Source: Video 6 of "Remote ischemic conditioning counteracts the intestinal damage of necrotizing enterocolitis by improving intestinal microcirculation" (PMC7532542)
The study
The authors induce NEC, an intestinal disease of premature infants, in mouse pups from postnatal day 5 to 9 (P5 to P9) by gavage of hyperosmolar formula, hypoxia and oral lipopolysaccharide. They test whether brief cycles of blocking and releasing hind limb blood flow affect the disease and intestinal blood flow.

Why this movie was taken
It is one of four recordings of the intestinal submucosa at P9 (breastfed control, NEC, and NEC with conditioning started at P5 or at P6). This one is an NEC pup without conditioning. The mouse is RosaGFP, anaesthetised and immobilised, imaged live by two-photon microscopy (20x water objective, 910 nm excitation). Single panel; green is presumably GFP, but the paper does not state which cells carry it in this line. The caption says submucosal arterioles are recorded; none is labelled in the frames. The first and last frames show different views; whether field or depth changes is not stated. Scale bar 50 µm; 28 frames, no clock, frame interval not given.

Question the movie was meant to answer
What are the calibre of submucosal arterioles and the movement of blood through them in an NEC pup?

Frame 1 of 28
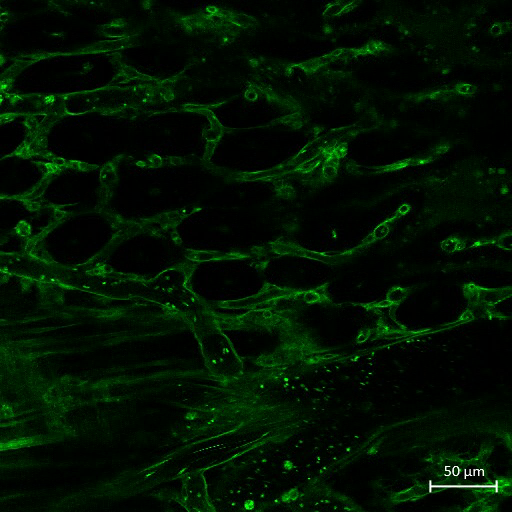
This is the wall of a neonatal mouse intestine, where submucosal arterioles feed capillaries that supply the mucosa and venules drain it. Arteriolar smooth muscle sets calibre, and because resistance changes steeply with radius, modest constriction can starve the epithelium of oxygen. The NEC protocol challenges this supply with hyperosmolar feeds, hypoxia and LPS; this untreated pup should show how wide the vessels are and how blood moves through them.

GFP-bearing cells outline a honeycomb of thin strands and small rings around dark ovals, probably capillaries and stroma around unlabelled crypt bases. Beside it, a branching vessel roughly 15 to 25 µm wide has GFP-positive walls and a dark lumen holding a few bright specks, presumably GFP-bearing blood cells or platelets. A much wider space nearby contains many more specks and may be a venule or small vein. Parallel fibres next to these vessels are probably smooth muscle.

The larger vessels are therefore open and contain blood elements. In one narrow vessel, an evenly spaced row of dots may be a fast cell caught on successive scan lines, hinting at flow. One frame cannot establish speed, direction, arteriole identity or abnormal constriction; without labelled plasma, dark lumens do not mean absent blood.

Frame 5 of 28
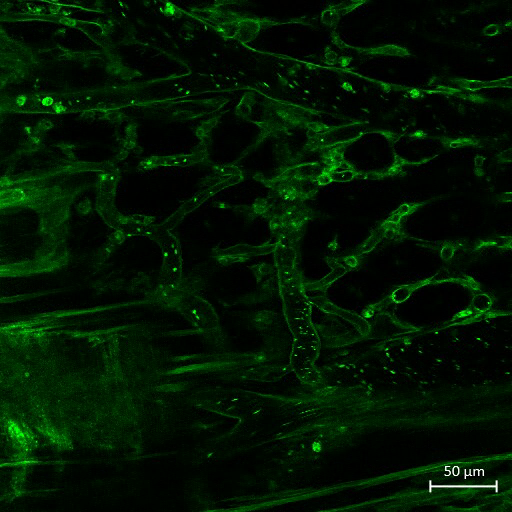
Blood is still moving through this untreated pup's wall vessels. The small GFP-bearing particles, probably platelets, are rearranged in every frame within the branching vessels and the wide space, and many appear as short streaks. In mice with a comparable reporter, platelets and leukocytes carry it while red cells are nearly dark (PMC8037568), so the dark lumens are probably full of blood.

Larger round cells, probably leukocytes, travel much more slowly. One in the wide vessel advances steadily, about 25 µm in all, while nearby walls hardly move. In another broad vessel a small group holds almost still from frame 3, the rearmost creeping about 3 µm. That fits rolling and adhesion in venules. LPS increases leukocyte adhesion in rat submucosal venules (PMC3220004), but round cells also roll in the study's breastfed recording, so rolling alone does not mark NEC.

The first vessel's long limb disappears while a roughly 20 µm vessel and converging branches come into view. Crossed muscle fibres appear at the same time, so the optical section has probably shifted through a tilted wall, and this is not evidence of constriction.

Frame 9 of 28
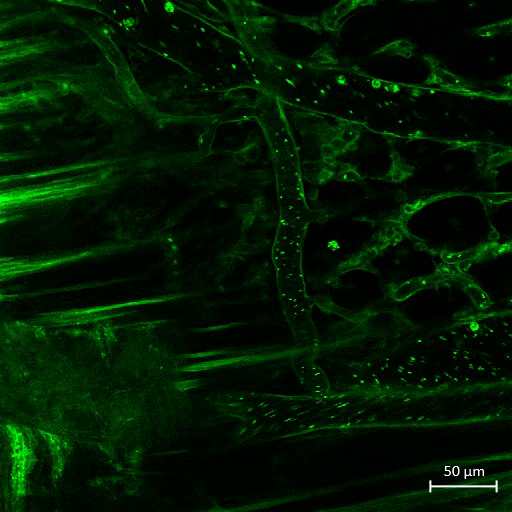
Blood runs in opposite directions through the two neighbouring large vessels while the gut wall moves in and out of the optical section. The roughly 20 µm vessel is now cut along more of its length and stays open, with particles throughout; its upper end seems to cross the broad vessel instead of draining into it, and its lower end meets a vessel about 25 µm wide. There the particles draw longer streaks than in the wide neighbouring space, and from frame 5 to 9 the two sets lean opposite ways. A line-by-line scan tilts a moving particle's image according to its direction. The slow round cell in the wide space kept moving away from the muscle-covered side into frame 7. If the small particles there go the same way, the streaming vessel carries blood toward that side. That fits an arteriole–venule pair.

The capillary-like branches beside the muscle fade by frame 7, return in frame 8 at much the same width, then give way again to muscle fibres. That reversal shows vessels leaving focus, not closing; breathing, gut motility or refocusing could cause it.

When the other broad vessel's round cells return in frame 8, two have barely moved and the rearmost has shifted about 3–4 µm, fitting adhesion or slow crawling by leukocytes. No constriction is evident.

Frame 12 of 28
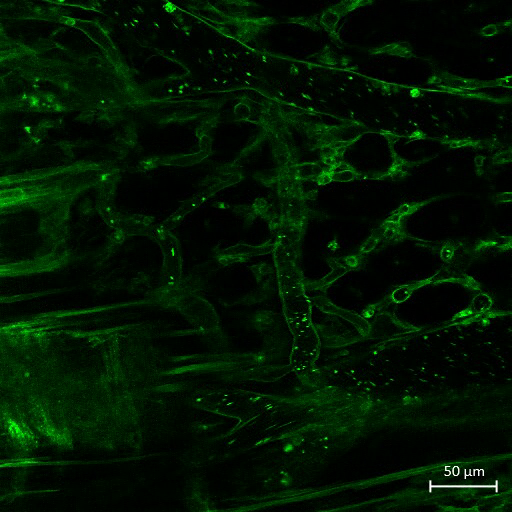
Blood still reaches small branches in this pup's submucosa, and the sinking optical section (or rising gut wall) now shows how they connect. The capillary-like network beside the muscle returns, open and with particles inside, some drawn out along a vessel's axis, so it probably carries flow. The roughly 20 µm vessel gives off narrow side branches toward the crypts, as a distributing arteriole would. Its lower part keeps its width; its upper part fades because its wall is being grazed.

The broad vessel's wall now runs unbroken past that upper end, strengthening the view that the two only cross. The streaming vessel below forks. Streaks in both limbs lean the same way as in the trunk, cutting across the axis of the upper limb instead of following it, so blood probably enters from the trunk and divides there, as in an arteriole.

A round cell stays against the broad vessel's upper wall throughout, while another, by the upper wall of the lower wide vessel, has crept about 9 µm since frame 9. The tissue around it barely moves, so this fits slow leukocyte crawling or rolling beside firm adhesion.

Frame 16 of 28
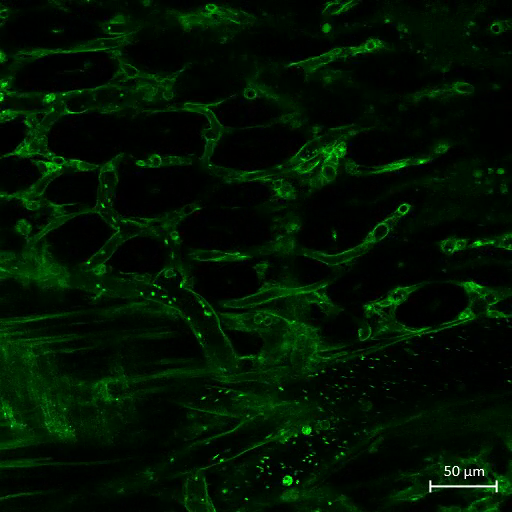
The focal plane moves toward the mucosa, showing more of the capillary honeycomb around the probable crypts. The roughly 20 µm vessel is progressively grazed and lost, while the broad vessel vanishes abruptly between frames 15 and 16. Nearby small branches stay open, so this is a depth change, not constriction.

From frame 13, the capillary-like network visibly joins another roughly 20 µm vessel, which stays open and carries particles toward or away from the wide lower vessel. A round cell just above it edges about 9 µm toward it. If that cell is a leukocyte drifting downstream, this is a collecting venule; crawling against flow remains possible.

In the lower wide vessel, one round cell advances steadily, about 20 µm in all, while a neighbour stays put, and a third near the wall covers about 10 and then 14 µm per frame to frame 14. Tissue shift cannot explain such unequal movement, so rolling and adhesion run side by side. In the vessel that joins the broad one, a rear round cell has crept about 10 µm since frame 8, toward the junction, and is closing on two that hardly move. Smaller particles rearrange past them, so the cells have not visibly stopped its flow.

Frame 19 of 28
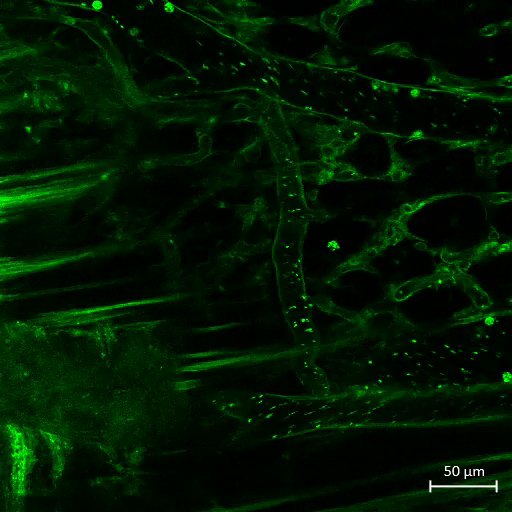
The submucosal vessels come back into view open as the section returns from the crypt side toward the muscle. The broad upper vessel is back by frame 17, and the central vessel reappears in frame 18. By frame 19 the central vessel is visible along nearly its whole length, still about 20 µm wide, down to the 25–30 µm vessel carrying parallel streaks. Its return at the old calibre is further evidence that its loss was a depth change, not constriction.

Before it fades in frame 18, the presumed collecting venule holds compact particles, while in frame 19 the central vessel shows many as flat dashes across its axis. Scanning shrinks the image of a cell that travels against the frame's slow scan (PMC6048163). The leaning streaks and slow cells in the wide vessel indicate which way the scan ran, so the dashes suggest brisk flow from the streaming vessel up toward the crossing, as in an arteriolar branch. This is inferred, not tracked.

In the lower wide vessel, one round cell shifts about 5 µm between frames 16 and 17 while its neighbour stays put. In the vessel joining the broad one, the round cells are now packed together and nearly still across frames 17 and 18, and frame 19 shows others along the broad vessel's walls, consistent with leukocyte adhesion without obvious blockage.

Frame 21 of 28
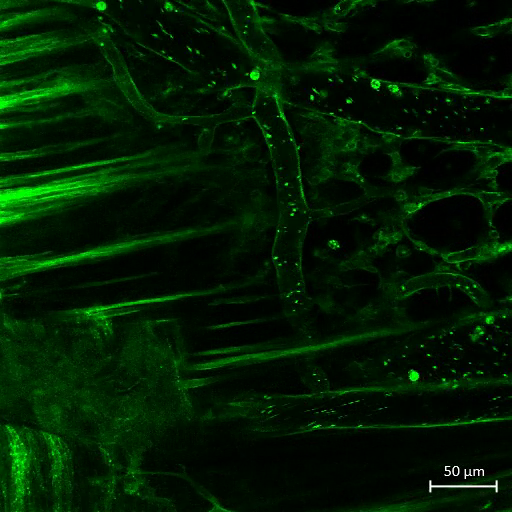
The central vessel continues at about 20 µm wide past the broad upper vessel as the section moves closer to the muscle, where fibres sharpen. By frame 21 it interrupts the broad vessel's outline at the crossing, confirming that it passes on the muscle side without draining into it. A side branch joins just below, about 10 µm wide along its curve and about 5 µm near the junction. Particles lie inside, so it is open; the taper may be local tone, normal branching or a grazed wall. Another thin branch heads toward the crypts, fitting an arteriole.

The central vessel's flat dashes largely give way to compact dots, so the earlier inference of faster flow there is weaker; pulsatile or slowing flow is possible.

In the broad vessel, a round cell advances about 15 µm between frames 20 and 21 while two others stay put, consistent with leukocyte rolling beside adhesion. No vessel visibly constricts over time.

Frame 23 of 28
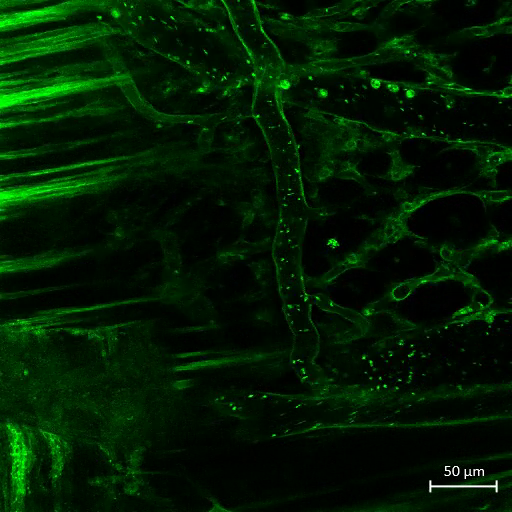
Blood continues along the central vessel and into its side branches as the section dips toward the muscle in frame 22, then returns toward the crypts. By frame 23 both walls can be followed down to the lower streaming vessel, still about 17–20 µm apart. The thin crypt-directed branch holds a row of particles in frame 22, and another branch, roughly 10 µm wide, emerges lower down in frame 23. This strengthens the view of a distributing arteriole fed from the streaming vessel. Some flat dashes return in its lumen, so flow may vary in speed.

The round cell that had reached the crossing in frame 21 is hidden in frame 22, and one emerges on the far side in frame 23. If it is the same cell, it rolled about 22 µm beneath the central vessel, as two vessels that cross without joining would allow. Elsewhere in the broad vessel, two round cells stay put and a third holds still between frames 22 and 23, while one on each side of the crossing advances about 5–7 µm, all movers heading away from the muscle-covered side. If these are rolling leukocytes, blood probably flows that way. A cell in the lower wide vessel moves about 14 µm in frame 22, then is lost as the section changes, so detachment cannot be inferred. Small particles still rearrange past the stationary cells.

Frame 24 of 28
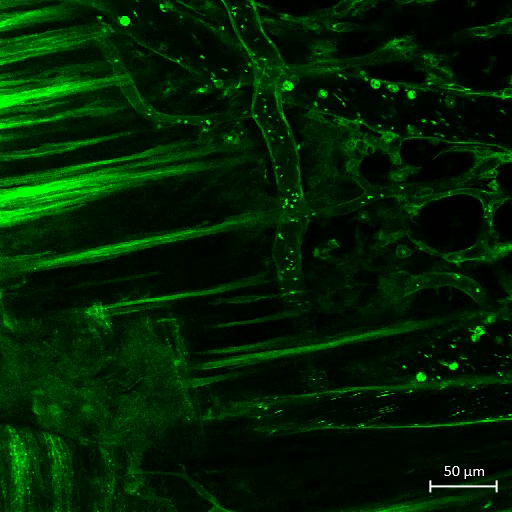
The central vessel keeps supplying or draining the crypt region while the muscle coat moves over its lower half. Its upper part still measures about 17–20 µm, and fibres cross where the lower part fades, so that loss is again depth, not closure. The thin branch can now be traced from it to the capillary honeycomb around the probable crypts, with particles at the far end, which strengthens the reading of a distributing arteriole. Compact dots, some clustered, replace most flat dashes in its lumen, while the lower vessel keeps long parallel streaks; flow in the central vessel may be slower or pulsing.

In the broad vessel, four round cells hold still, while the one at the crossing shifts about 3 µm and another upstream, if it is the same cell, about 9 µm. Both move away from the muscle-covered side, as in frame 23, supporting slow rolling beside adhesion. Round cells reappear in the lower wide vessel with the changed section, so new arrival cannot be inferred.

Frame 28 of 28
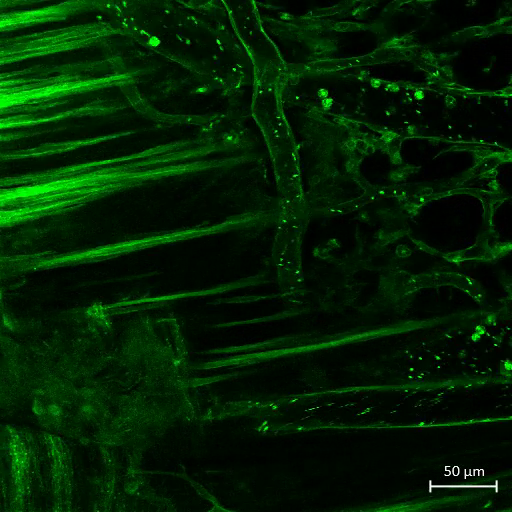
Leukocyte-like cells now show clear stop-and-go rolling. The tissue holds almost still from frame 24 to the end, so drift cannot explain their movement. In the broad vessel, one advances about 27 µm, while another leaves the crossing, reaches a stationary cell in frame 27 and lies just past it in frame 28, about 32 µm in all. A third creeps only about 6 µm along the upper wall. A cell in the lower wide vessel moves about 15, 7, then 5 µm per frame, and, if it is the same cell, nearly 40 µm in the last.

All the movers head away from the muscle-covered side, strengthening the case that blood drains that way through probable venules. In the streaming vessel the streaks lean opposite to those in the wide vessel beside it, so blood there runs the other way, as arterial inflow beside venous outflow would. Other round cells stay put, probably adherent, while small particles rearrange around them every frame, so flow continues.

The central vessel, probably an arteriole, remains about 17–20 µm wide above the muscle, and its thin crypt-directed branch still carries particles. No constriction develops here, but this cannot exclude abnormal baseline tone or slowed flow.

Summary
In this gut wall, submucosal vessels probably feed and drain a capillary honeycomb around crypts, and smooth muscle tone sets how much blood reaches the mucosa. No clock is shown, so times are frame numbers. GFP-bearing particles, probably platelets, rearrange throughout, so blood keeps moving. From about frame 5, a central vessel comes into view. Its crypt-directed branches, traced to the honeycomb by frame 24, make it a probable distributing arteriole, rising from a streaming vessel below it. It crosses a broad vessel, probably a venule, on the muscle side without joining it (frame 21). The central vessel fades around frame 16 and returns at its old width by frame 19; with muscle fibres and crypts trading places, this shows shifting depth, not constriction. In the wide vessels some leukocyte-like cells stay put while others move in steps, clearest in frames 24–28, away from the muscle-covered side. Particle streaks in the streaming vessel and its wide neighbour lean opposite ways, so the two carry blood in opposite directions, as an arteriole and its companion venule do.

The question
Partly answered. The probable arteriole is about 17–20 µm wide wherever both walls are in section (frames 9, 19, 23 and 28), with no visible constriction over time. Its side branches are about 5–10 µm wide and carry particles. The streaming vessel below it is about 25–30 µm wide and is probably the parent arteriole. If platelets and slow cells in the wide vessel travel together, streak tilt puts arterial flow toward the muscle-covered side, dividing at the fork, and venous flow the other way. Absolute speed remains unmeasured, because the scan timing is unknown. In the study's breastfed recording, the matching trunk and branches are about 27–28 and 19–23 µm wide, so these two clips alone show little difference in calibre. Particles in its large vein draw much longer streaks (the longest tenth at least 14 µm, against 6 µm in the wide vessel here), which fits slower venous flow in the NEC pup only if the scan settings and vessel orders match. The caption reports reduced arteriolar diameter and velocity; one field per group cannot test that.

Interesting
First, round cells roll, pause and adhere in the wide vessels, but none is evident in the central vessel. In one vessel joining the broad venule, a rear cell creeps about 16 µm between frames 3 and 15 and closes on two almost stationary ones, forming a packed group by frame 18. This could mean inflamed venular endothelium recruiting leukocytes, but round cells also roll in the breastfed recording, so surgery or baseline rolling may contribute. Labelling neutrophils and platelets, blocking P-selectin and counting rolling and adherent cells in several pups per group would test it.

Second, particles in the central vessel alternate between flat dashes (most clearly frame 19, less so 23) and compact dots (frames 20 and 24). Flow may pulse or slow intermittently. Confidence is low, because few particles are in section and scanning shapes these marks. Fast line scans along the vessel with labelled plasma, synchronised to the heartbeat, would measure it.

Third, one crypt-directed branch narrows from about 10 to 5 µm near its origin (frame 21). Local muscle tone might gate mucosal supply there, but normal branching or a grazed wall could look the same. Depth stacks, a smooth muscle label and a vasodilator would distinguish these.

